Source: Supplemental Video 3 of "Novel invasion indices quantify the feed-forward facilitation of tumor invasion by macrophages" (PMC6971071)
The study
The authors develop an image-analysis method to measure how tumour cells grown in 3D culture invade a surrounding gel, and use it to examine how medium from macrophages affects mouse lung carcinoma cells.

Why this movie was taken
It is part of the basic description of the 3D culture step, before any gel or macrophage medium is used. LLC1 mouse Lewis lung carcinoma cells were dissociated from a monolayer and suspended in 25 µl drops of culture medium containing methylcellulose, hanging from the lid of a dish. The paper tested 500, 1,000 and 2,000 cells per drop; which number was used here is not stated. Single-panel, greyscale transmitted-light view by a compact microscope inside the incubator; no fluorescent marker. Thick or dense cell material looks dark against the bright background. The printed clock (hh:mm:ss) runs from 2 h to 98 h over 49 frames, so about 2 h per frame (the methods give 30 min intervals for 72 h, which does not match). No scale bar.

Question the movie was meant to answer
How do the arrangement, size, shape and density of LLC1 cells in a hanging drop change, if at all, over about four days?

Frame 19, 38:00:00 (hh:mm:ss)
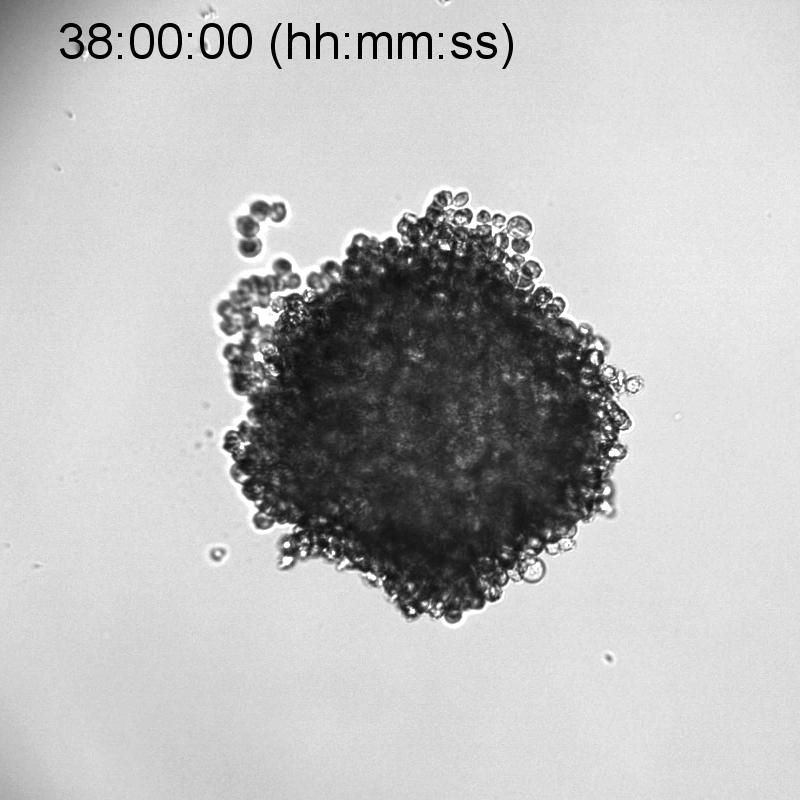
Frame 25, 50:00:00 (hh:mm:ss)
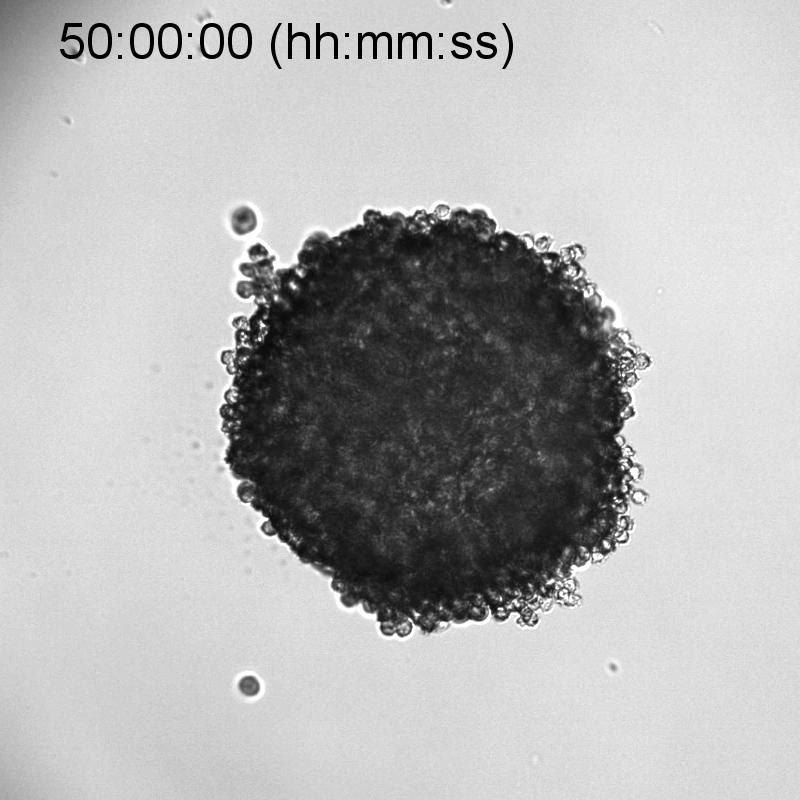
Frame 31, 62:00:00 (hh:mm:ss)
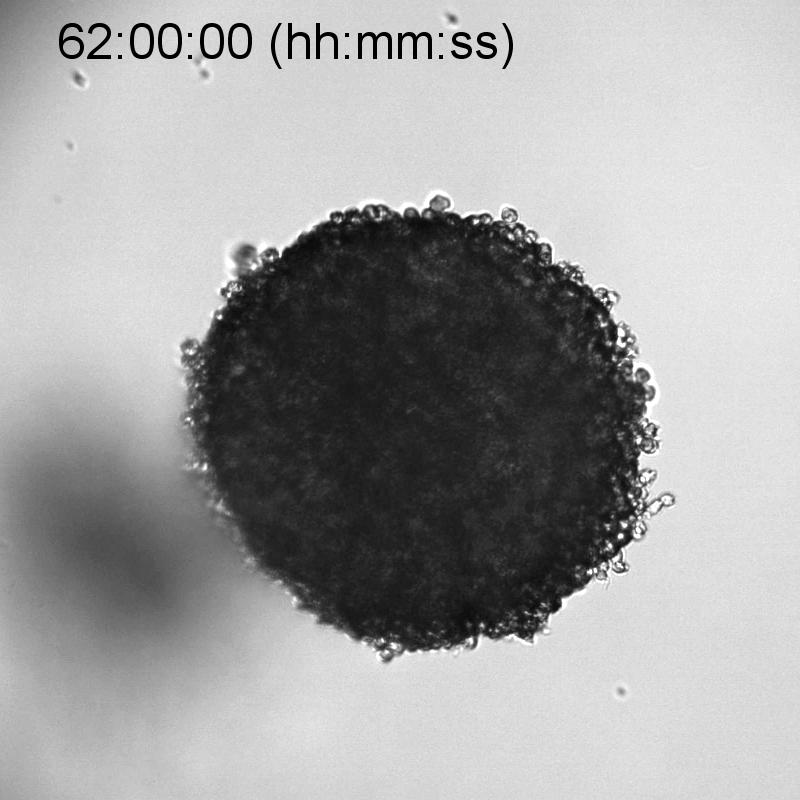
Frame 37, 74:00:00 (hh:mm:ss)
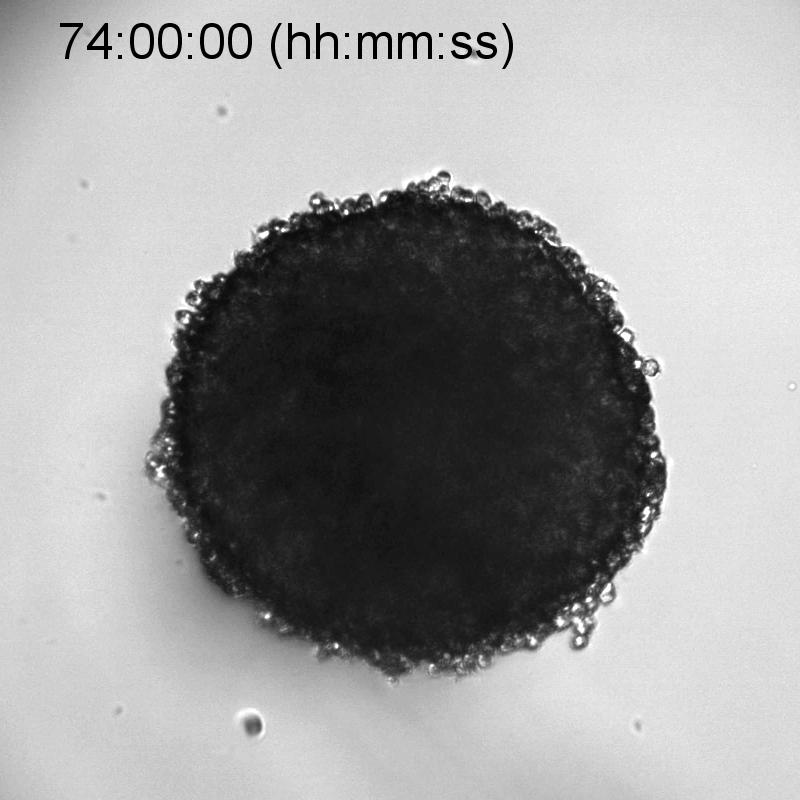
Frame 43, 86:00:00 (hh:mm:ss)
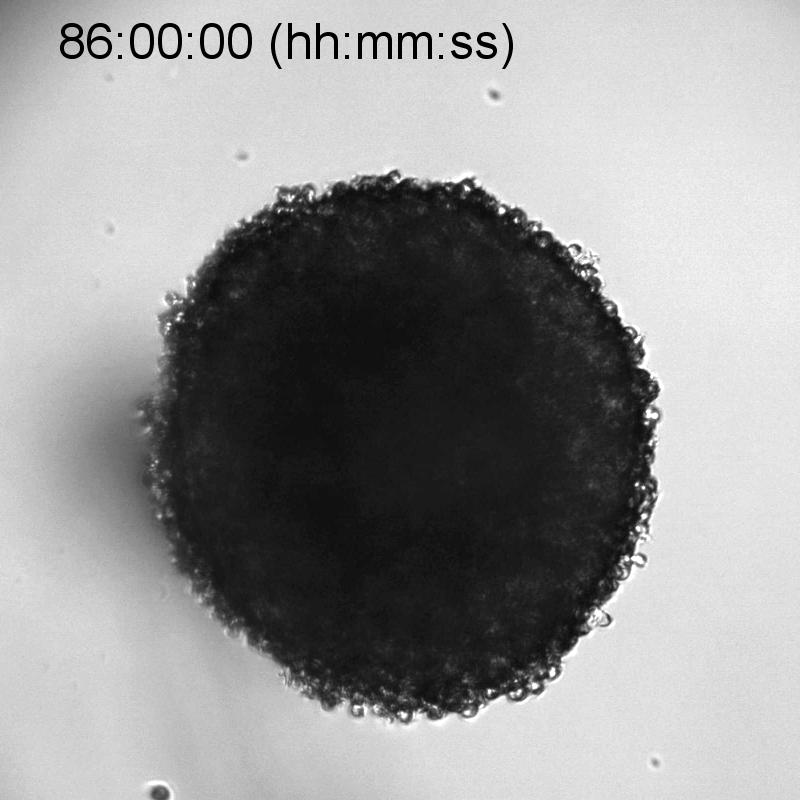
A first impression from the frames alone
Free cells hang nearly still for many hours and seem to share the slow creep of scattered particles, as if held in a weak film. Between 2 and 4 h nearly all outlying cells were gathered to the centre. Yet from about 36 to 62 h one to four free bodies stay in almost the same place beside the rim until the growing margin reaches them. Another small body is almost fixed near the opposite part of the rim at 38-44 h. After about 50 h, small particles on different sides of the spheroid shift slowly in the same direction by similar amounts, and the remaining free body moves roughly with them, while the spheroid centre stays put. If the liquid-air surface had stayed slippery, free cells should have slid inward. Serum proteins are known to form viscoelastic films at air-water interfaces, so the drop surface may become a weak substrate. Gelling or thickening of the methylcellulose medium, or an unseen matrix tether, are alternatives. The notes treat the drop as having no solid floor.

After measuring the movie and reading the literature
Specks around a tumour ball creep together
In one hanging drop, six tracked specks drift slowly together like one slightly stretchy sheet while the tumour ball drifts another way, but most loose cells do not follow them, so the idea that the drop surface turns into a sticky film that holds cells is not supported.

As tumour cells gather at the bottom of a hanging drop they are usually thought to rest on nothing solid. The first reader proposed that the drop surface becomes a weak film, because some free cells hardly move and scattered specks creep together.

The decisive count went against the part about cells. For every detached body in frames 15-49 we compared its step with the motion of nearby specks. Of 48 body-frames, 22 had no partner in the next frame. Of 26 linked steps, 10 agreed within 4 pixels, no better than assuming the body stood still (9 of 26). Applied to the specks, the same test agreed in 165 of 167 steps. The last body beside the upper-left rim failed in 5 of 5 steps. Three bodies did follow, but only one was cell-sized, for 2 of 3 steps. The upper-left bodies form chains to the rim and finally join it; a link to the spheroid explains them better, although the link is inferred.

The creep of the specks is real: 6 of 6 tracked specks share it. Four of them move by (+56,+131) pixels between frames 26 and 49, with a small expansion and later shrinkage and a residual growing from 1-2 to 6.6 pixels. The fitted spheroid centre moves the other way horizontally, so it does not stay put. Fixed shading rules out re-cropping.

The suggested time course fails. At least one speck is visible in frame 1 and moves about 10 pixels while the crowd of cells is swept inward. A free cell also stays still at 4-6 h and then moves. Later, bodies appear or vanish between 2 h frames at 48-96 h.

Where the specks lie was not tested; there is no depth information, and no bead or no-serum control. A thin deformable layer at the drop surface (about 45%) and specks on a solid surface shifting relative to the drop (about 35%) both remain. Common drift alone is not specific: it appears in the HT1080 drop, where late in the movie the spheroid drifts by a similar amount, and in both gel movies opened. Methylcellulose gel is less likely, since the paper's Figure S1 shows clusters staying scattered without it.

The passages and Figures 1, 2, 5 and S1 do not report the effect. The nearest opened paper, PMC5736630, tracks beads caught in bacterial films at oil-water interfaces. What is left as new is small: specks creeping together in one LLC1 drop, and some pairs in one HT1080 drop.

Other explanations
1. Specks on a solid surface that shifts relative to the drop, about 35%. For: near-rigid, present early, unaffected by sweeping cells, drift in both gel movies. Against: late residual 6.6 px and 2-3% scale change, though refocusing or a change in drop lensing could give the latter; one cell-sized body follows them for 2 of 3 steps.
2. Gelling or slow flow of methylcellulose, about 10%. For: 0.24% in the medium. Against: other bodies still move at 48-96 h; Figure S1 shows clusters scattered for days without methylcellulose.
3. Pure camera or stage drift, about 10%. Adequate for late HT1080 frames. Against in the main movie: specks and spheroid move in different directions, unless the spheroid also slid inside the drop.
4. Chance agreement of the three riding bodies: cannot be excluded, since 10 of 26 against 9 of 26 for a stationary model.

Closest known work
Nearest opened: PMC5736630 (passages). Tracer beads at a hexadecane-water interface become embedded in an elastic film made by Pseudomonas PAO1 over 24 h, but not by PA14. Same: immobile tracers read as a film. Differs: bacterial, oil-water, defined beads known to be at the interface.
PMC10137346 (opened, passages): serum albumin at the air-water interface; protein films there have a viscoelastic modulus. Differs: no cells or drops culture.
PMC8869754 (opened, passages): devices to watch cells aggregate in hanging drops; no film or creep in passages returned.
Search results only, not opened: PMC10565825, PMC9869332 (protein nanosheets for cell adhesion at liquid interfaces), PMC9404539 (sedimenting particles in pendant drops).
Left as new: only the co-creep of debris specks in a spheroid hanging drop, with unknown depth. Seven searches showed no such report.

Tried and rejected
Claim that free cells ride with the specks: narrowed after the count test. First run of that test included pieces of the loose aggregate in frames 3-11 and was restricted to frames 15-49. Re-cropping: rejected, fixed shading. Fixed sensor dust: rejected, specks travel over 100 px. Tracks P4, P7, P9 of the first tracker mixed objects near the top edge and timestamp; discarded and re-tracked. Threshold centroid spoiled by the shadow after frame 29; replaced by circle fit. Gel movies as no-drift controls failed: they drift. The number of single-frame detections (770 of 859 tracks) includes noise and is not used as evidence of mobility.

